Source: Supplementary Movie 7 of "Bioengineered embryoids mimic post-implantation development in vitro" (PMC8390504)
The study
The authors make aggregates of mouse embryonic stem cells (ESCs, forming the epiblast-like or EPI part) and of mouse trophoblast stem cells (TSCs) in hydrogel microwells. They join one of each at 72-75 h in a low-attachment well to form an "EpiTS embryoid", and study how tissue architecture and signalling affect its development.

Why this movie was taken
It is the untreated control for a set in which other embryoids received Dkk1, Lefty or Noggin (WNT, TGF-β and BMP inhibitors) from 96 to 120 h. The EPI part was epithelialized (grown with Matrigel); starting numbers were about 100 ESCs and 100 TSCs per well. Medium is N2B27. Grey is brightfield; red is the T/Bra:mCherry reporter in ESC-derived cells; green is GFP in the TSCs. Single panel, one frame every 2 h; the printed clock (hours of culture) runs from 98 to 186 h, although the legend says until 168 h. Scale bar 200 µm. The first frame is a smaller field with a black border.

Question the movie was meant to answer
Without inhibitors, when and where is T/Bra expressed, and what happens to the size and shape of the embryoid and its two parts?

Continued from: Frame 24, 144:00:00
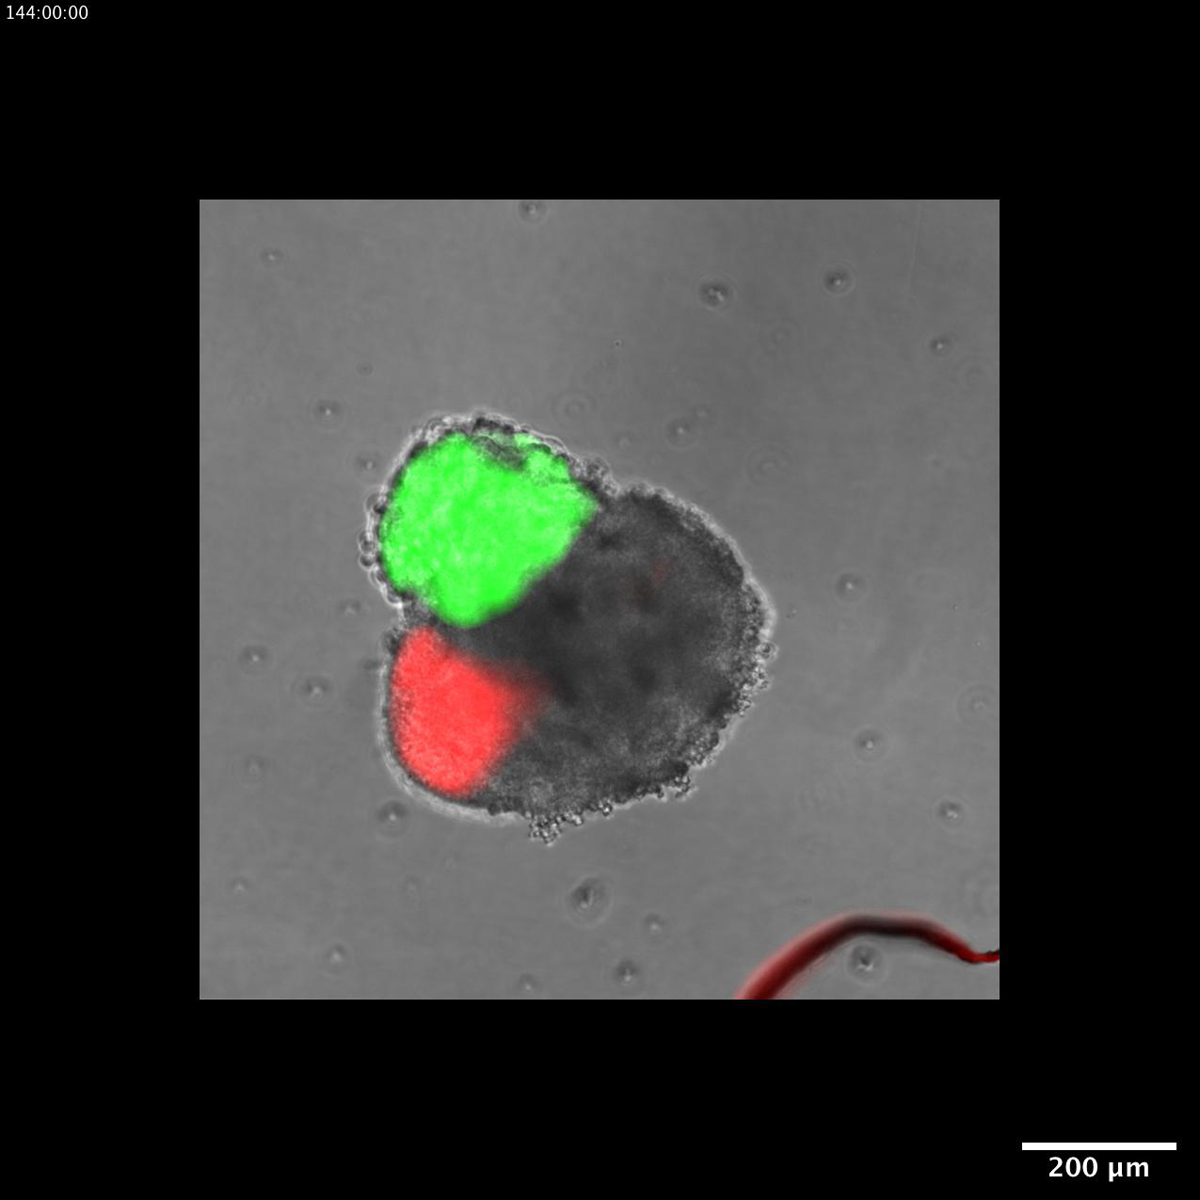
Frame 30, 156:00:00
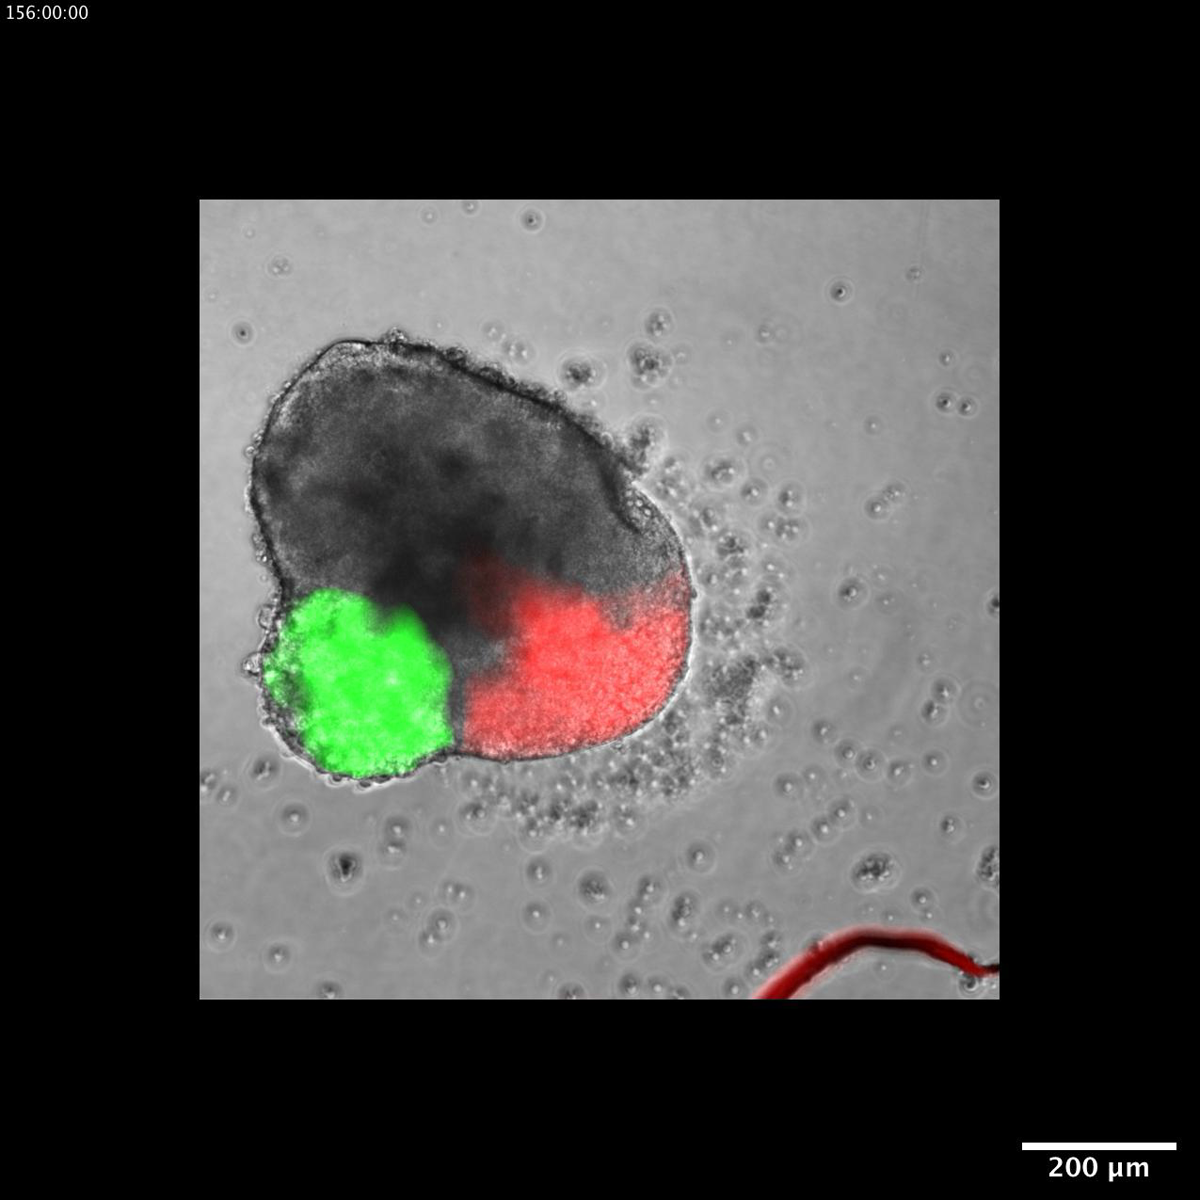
The EPI part is growing fast and elongating, and its T/Bra territory is expanding while staying confined to one end. The mCherry domain gains about 80% in area, from roughly 200 to 270 µm in mean diameter, mostly after 148 h. The EPI part meanwhile gains about half in area, its long axis rising from roughly 520 to 650 µm; it widens too, so this is overall growth with only modest elongation. Proliferation, new T/Bra activation and mesoderm-like cell rearrangement could all contribute; single cells are not resolved. In gastruloids, a T/Bra-positive pole similarly marks the posterior, extending end (PMC5702072), though this one remains broad and blunt.

The embryoid turns steadily, but T/Bra keeps its place beside the TSCs, so its polarity is stable. A dimmer, blurred mCherry extension reaches inward from 148 h, perhaps positive cells at another depth. From 152 h a crease forms on the outer flank near the T/Bra boundary, suggesting the tissue is folding or bulging unevenly.

The TSC part does not grow and may shrink slightly. Rounded cells collect around the T/Bra bulge, so shedding accompanies growth.

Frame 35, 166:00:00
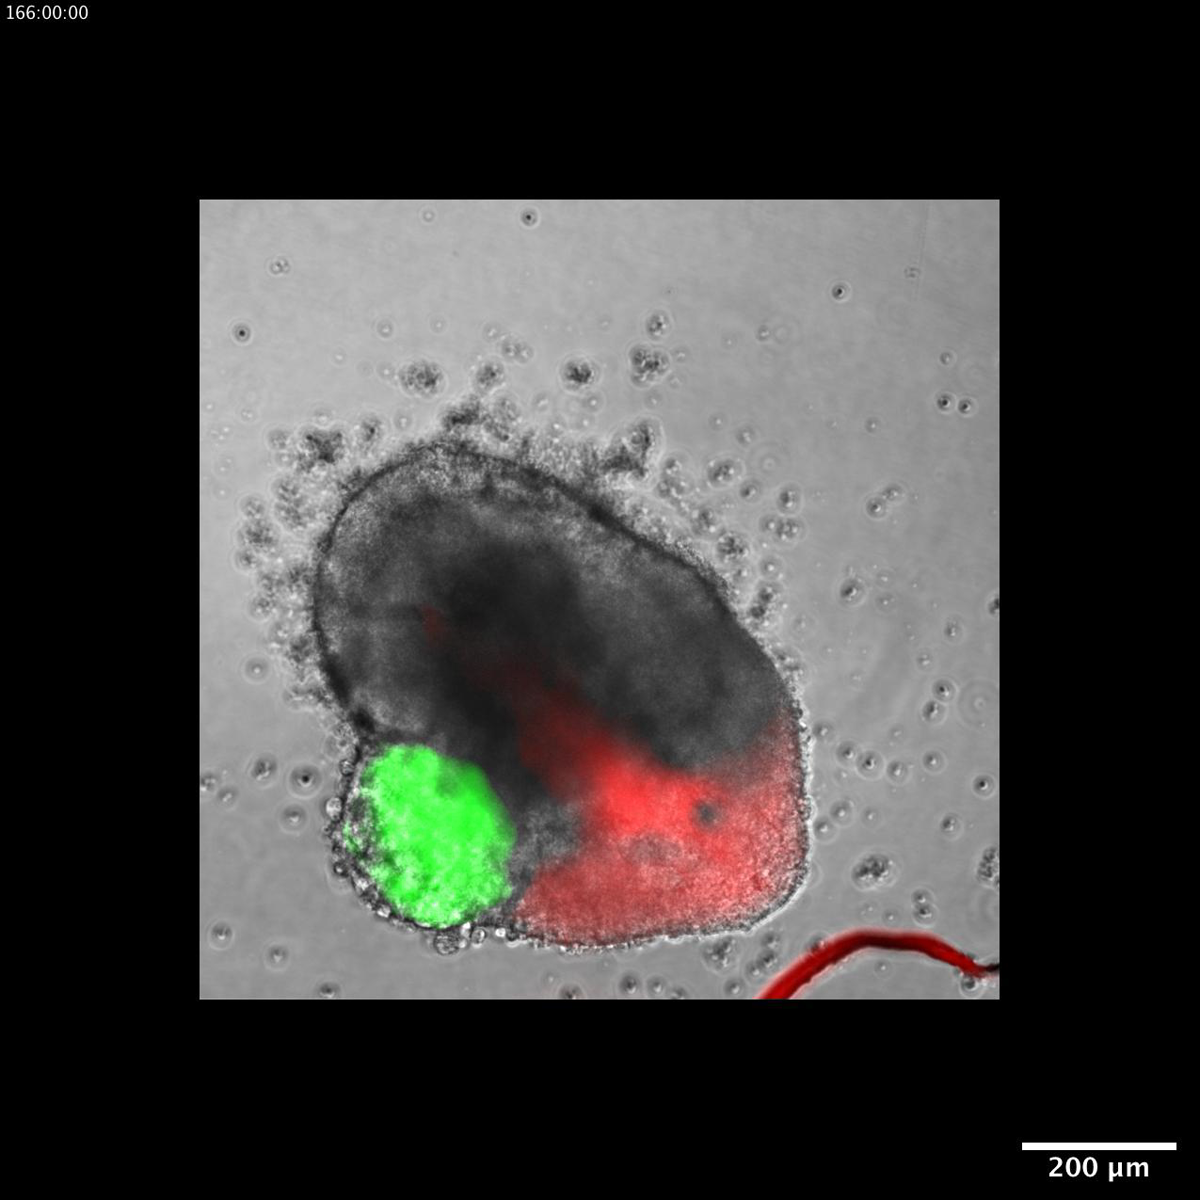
The EPI part continues to elongate, and its T/Bra territory is being reorganized as it enlarges. Its long axis lengthens from about 650 to 780 µm, and the T/Bra end broadens to about 370 µm, staying blunt. From 162 h mCherry no longer fills this end evenly: the outer margin dims, while a brighter inner band points along the axis toward the T/Bra-negative pole, with faint traces and a tiny focus deeper inside. Outer cells may be downregulating T/Bra as mesoderm matures, while positive cells persist or move inward, as in an axial streak. Tissue thinning, turning or focus could give the same pattern.

The flank crease smooths out by 166 h, so it was not a lasting fold. A reporter-negative gap beside the TSCs widens, perhaps of EPI cells that never expressed T/Bra or lost it. The GFP-positive TSC area shrinks by about a fifth behind a rim of GFP-negative rounded cells, consistent with loss. As the embryoid drifts, it leaves shed cells behind its distal pole.

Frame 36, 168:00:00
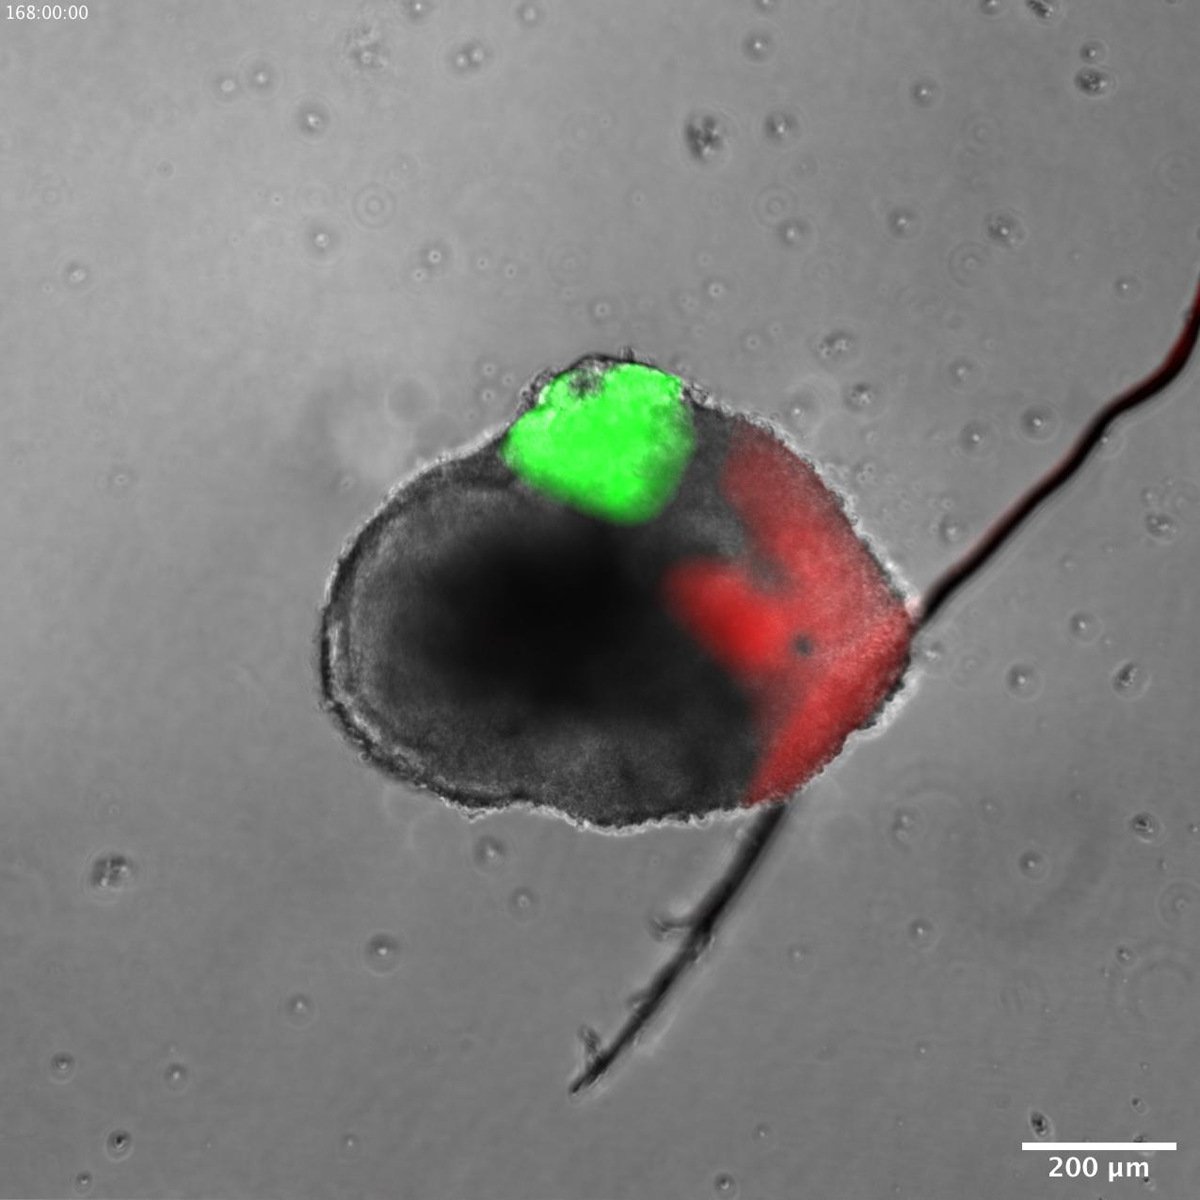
The EPI part keeps its T/Bra polarity, and the main arrangement seen at 166 h holds when viewed from the other side. Between frames the embryoid flips over, reversing the order of TSCs, T/Bra end and distal pole, and most shed cells vanish, probably at a medium exchange. The T/Bra end still carries dimmer outer mCherry and a brighter inner prong pointing along the axis. This makes a single viewing angle a less likely cause of that pattern and fits an internal population, perhaps ingressed mesoderm-like cells, though thicker tissue would also look brighter. The faint traces that ran deeper toward the distal pole are not visible from this face, where the dense core may hide them.

The EPI part remains about 770 µm long, so no further elongation is evident. T/Bra spans nearly 500 µm across this face and the end now tapers, but the flip and a fibre touching it could explain both; the fibre's own fluorescence is not T/Bra. The distal margin shows a layered rim, possibly epithelium. The TSC part stays compact, and a reporter-negative gap still separates it from T/Bra.

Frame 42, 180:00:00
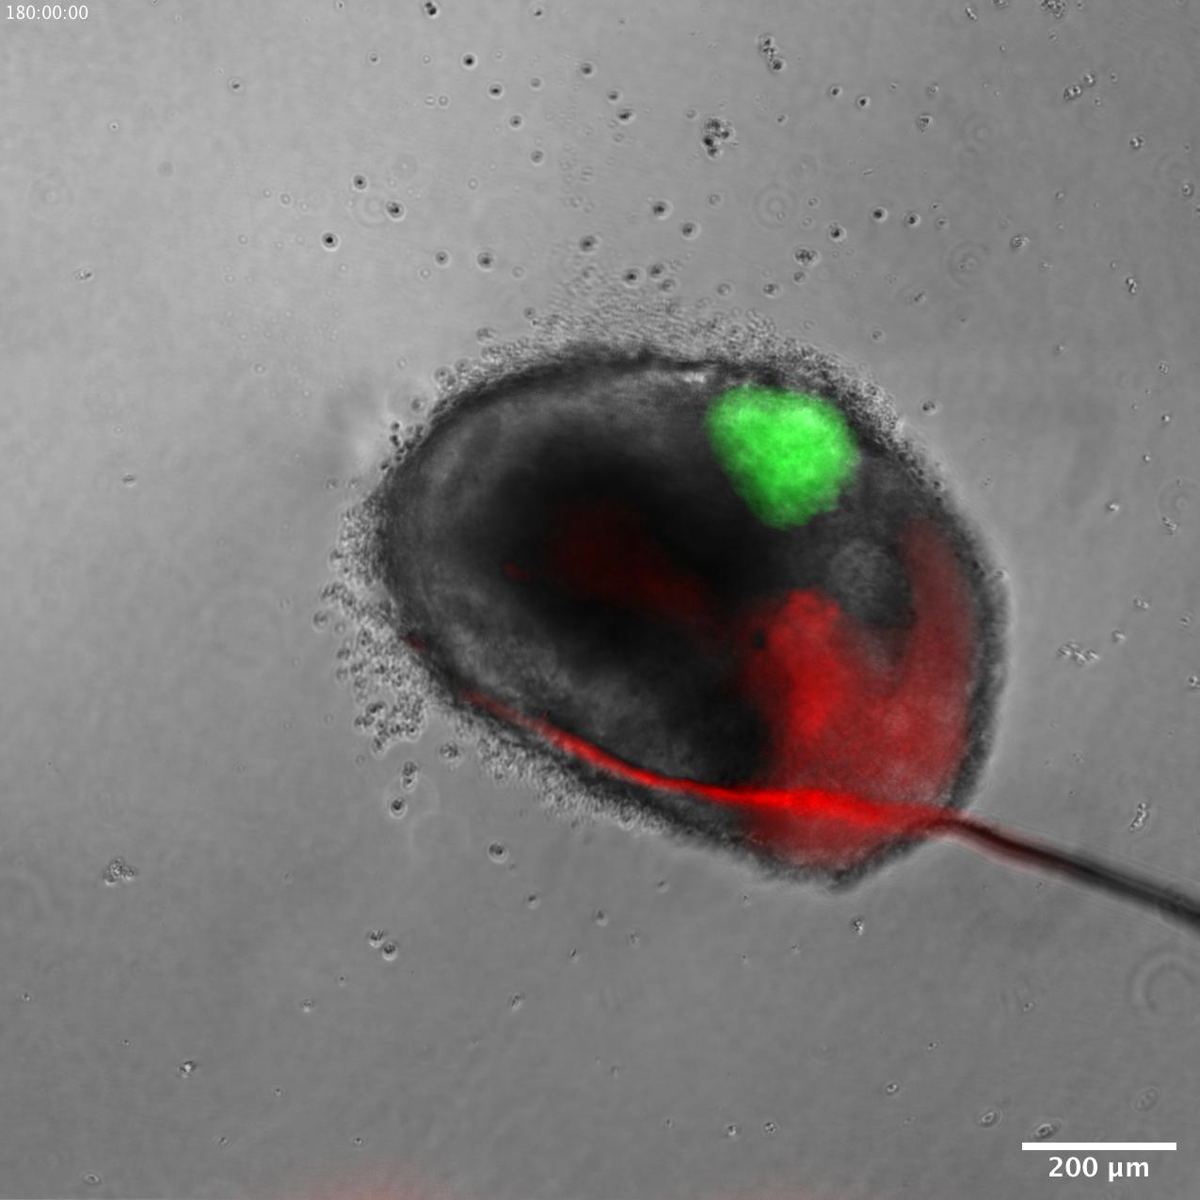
The EPI part keeps its T/Bra pole and goes on growing without slowing: its long axis rises from about 770 to 870 µm and the embryoid outline gains roughly a quarter in area, at least as fast in absolute terms as before the flip. About 16% had been gained by 176 h, before the focus shifted and loose cells crowded the edge, so rolling and blur are unlikely to explain it. From 178 h a halo of small rounded cells appears around the distal pole and flanks. Many are probably dying, perhaps because diffusion no longer feeds so large a tissue, though viability is not labelled. The focus moves toward the settled cells at the same time, so part of the sudden increase may be cells coming into view.

The inner T/Bra prong persists as the outer arm beside the TSCs thins and dims. A faint deeper mCherry patch emerges from about 170-172 h and strengthens, reaching toward the distal pole. It resembles the inward traces seen at 162-166 h, so rolling and focus may be uncovering existing T/Bra cells, although inward-moving mesoderm-like cells or new activation could add to it. A rounded, reporter-negative structure near the prong may be a small cyst. The bright streak is the fibre.

The GFP-positive TSC area shrinks from about 250 to 200 µm wide and sinks within the outline, suggesting loss or partial enclosure by EPI tissue, unless rolling hides it. The T/Bra end rounds again, so its taper at 168 h was not lasting.

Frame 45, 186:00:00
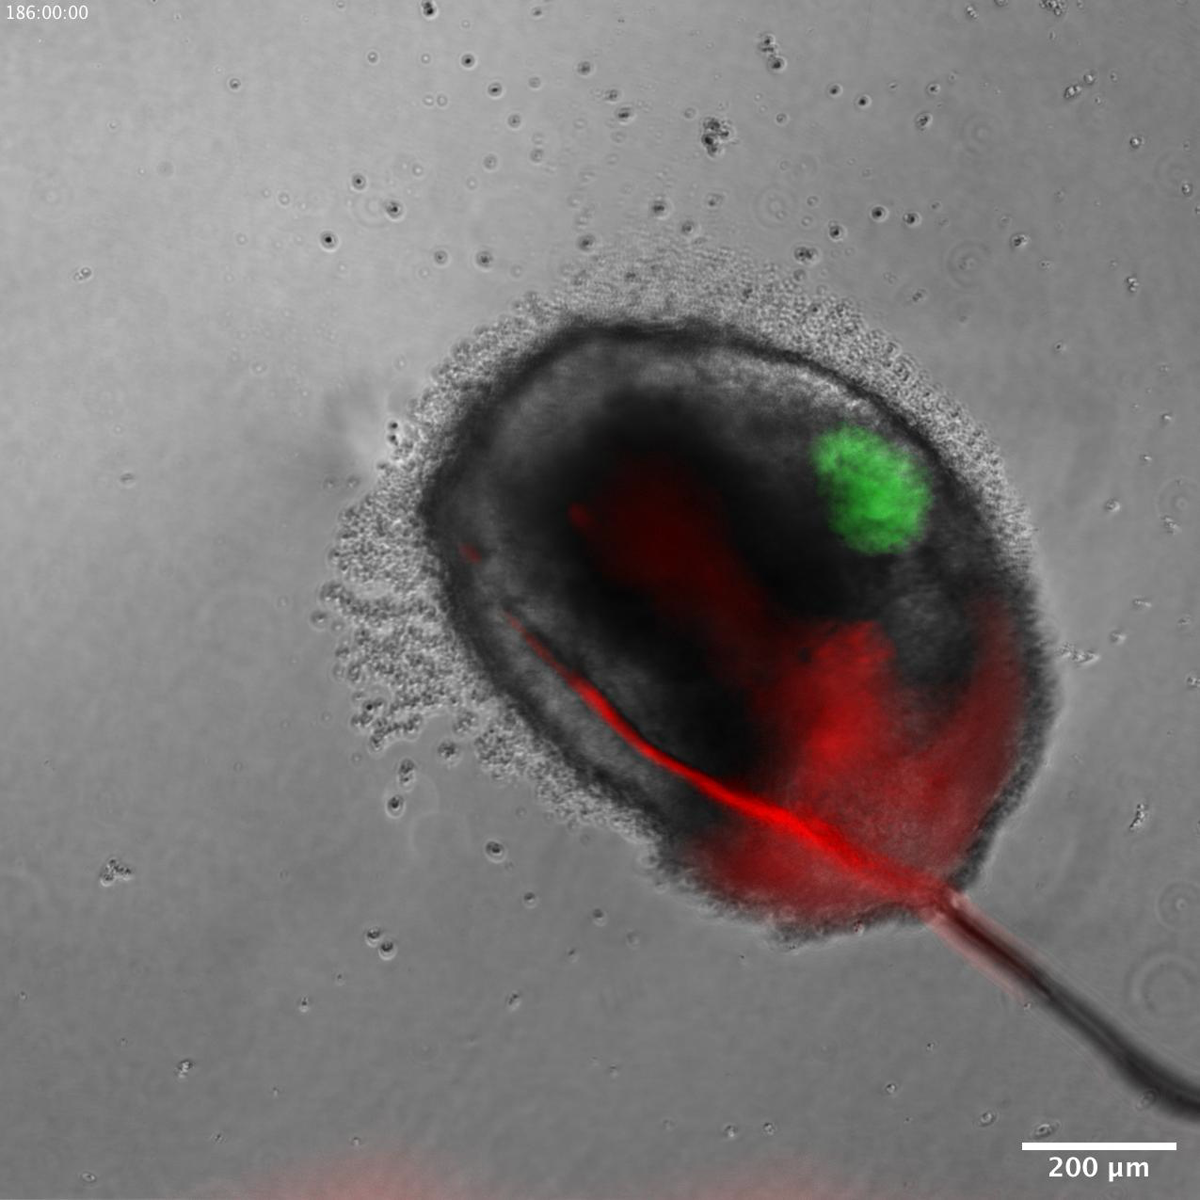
The EPI part ends the movie with a more continuous T/Bra axis: the deep patch brightens and joins the bright prong in a dim band pointing toward the distal pole, with the tiny focus beyond its tip. Since fainter traces followed a similar course at 162-166 h, the band is probably not wholly new; mesoderm-like cells extending inward, or further T/Bra activation along this path, could strengthen it. The prong dims slightly, so slight rolling or focus could also be exposing the band.

The EPI part is still growing: the embryoid outline gains about a tenth in area in 6 h and its long axis reaches about 930 µm, although rolling and the blurred edge may contribute. A shallow notch forms on the flank where T/Bra begins, making that end more lobe-like, but the embedded fibre could be deforming it. The reporter-negative structure keeps its place between prong and TSCs, supporting a real cyst-like feature.

The GFP-positive TSC area narrows from about 200 to 150 µm and dims, mostly after 184 h, as it recedes from the margin. So fast a drop suggests burial or turning more than cell death alone. The shed-cell halo thickens, so loss continues even as T/Bra polarity survives without inhibitors.

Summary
The EPI epithelium and the TSCs stay joined and sorted, but only the EPI part grows. BMP from the TSCs, relayed through WNT and Nodal in EPI cells, may trigger or bias T/Bra, as in the mouse embryo, but none of these signals is imaged, and gastruloids polarize T/Bra without trophoblast or BMP (PMC5702072). From 98 to 120 h the EPI part enlarges slowly as a rounded tissue without detectable T/Bra. A faint signal at 122 h becomes a convincing patch by 134 h, while growth continues. By 142-144 h T/Bra occupies one shoulder beside the TSC junction, though turning exaggerates its sudden rise. From 144 to 168 h the EPI part lengthens from about 520 to 770 µm and also widens, and T/Bra spreads while remaining at one end. From 162 h that end acquires a dimmer margin, a brighter inner prong and faint traces running deeper, which reappear as a stronger deep band by 186 h. Growth continues undiminished to the end, reaching about 930 µm, while shed cells accumulate. The GFP-positive TSC area shrinks and recedes from the margin by 186 h.

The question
The movie answers this partly. T/Bra is absent at 98 h, provisional at 122 h, clear at 134 h and polarized beside the TSCs at 144 h. It remains at one end of the EPI part at 168 and 186 h, with an inward extension. The EPI part grows from a rounded tissue about 300 µm across to a blunt oval about 930 µm long, without a narrow outgrowth, whereas the TSC part never clearly expands. Exact onset and growth rates are uncertain because the embryoid turns at 122 and 144 h and flips over at 168 h. Timing and shape vary: in the untreated, epithelialized embryoid of Supplementary Movie 5, T/Bra is already one-sided at the TSC junction at 123 h, and a narrow curved lobe later extends. Neither embryoid shows which pathways are required.

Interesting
First, T/Bra reorganizes into an inner prong and a deep band (162-166 h, again by 186 h). This could be mesoderm-like cells moving inward, or new activation along the axis; the band's late brightening may partly be rolling that uncovers it. I am moderately sure of the pattern but not its cause; light-sheet tracking of mosaically labelled cells, with staining for Snail, E-cadherin and Tbx6, would separate these.

Second, T/Bra becomes one-sided without visceral endoderm: the opposite junction looks negative at 144 h, when the visible fibre lies away from the embryoid. Self-organized WNT-Nodal feedback or uneven TSC contact could break symmetry. I am fairly sure of the polarity; live WNT and SMAD reporters, and TSCs placed at chosen sites, would test the cause.

Third, the GFP-positive area falls from about 280 µm wide (144 h) to 150 µm (186 h) while T/Bra persists. The decline is gradual from about 150 h, so it is not only a final turn. TSC death, reporter loss or enclosure by EPI tissue are possible; I am unsure which. Cleared 3D imaging with Cdx2 and cleaved caspase-3, and late TSC ablation, would test TSC fate and whether T/Bra still needs them.

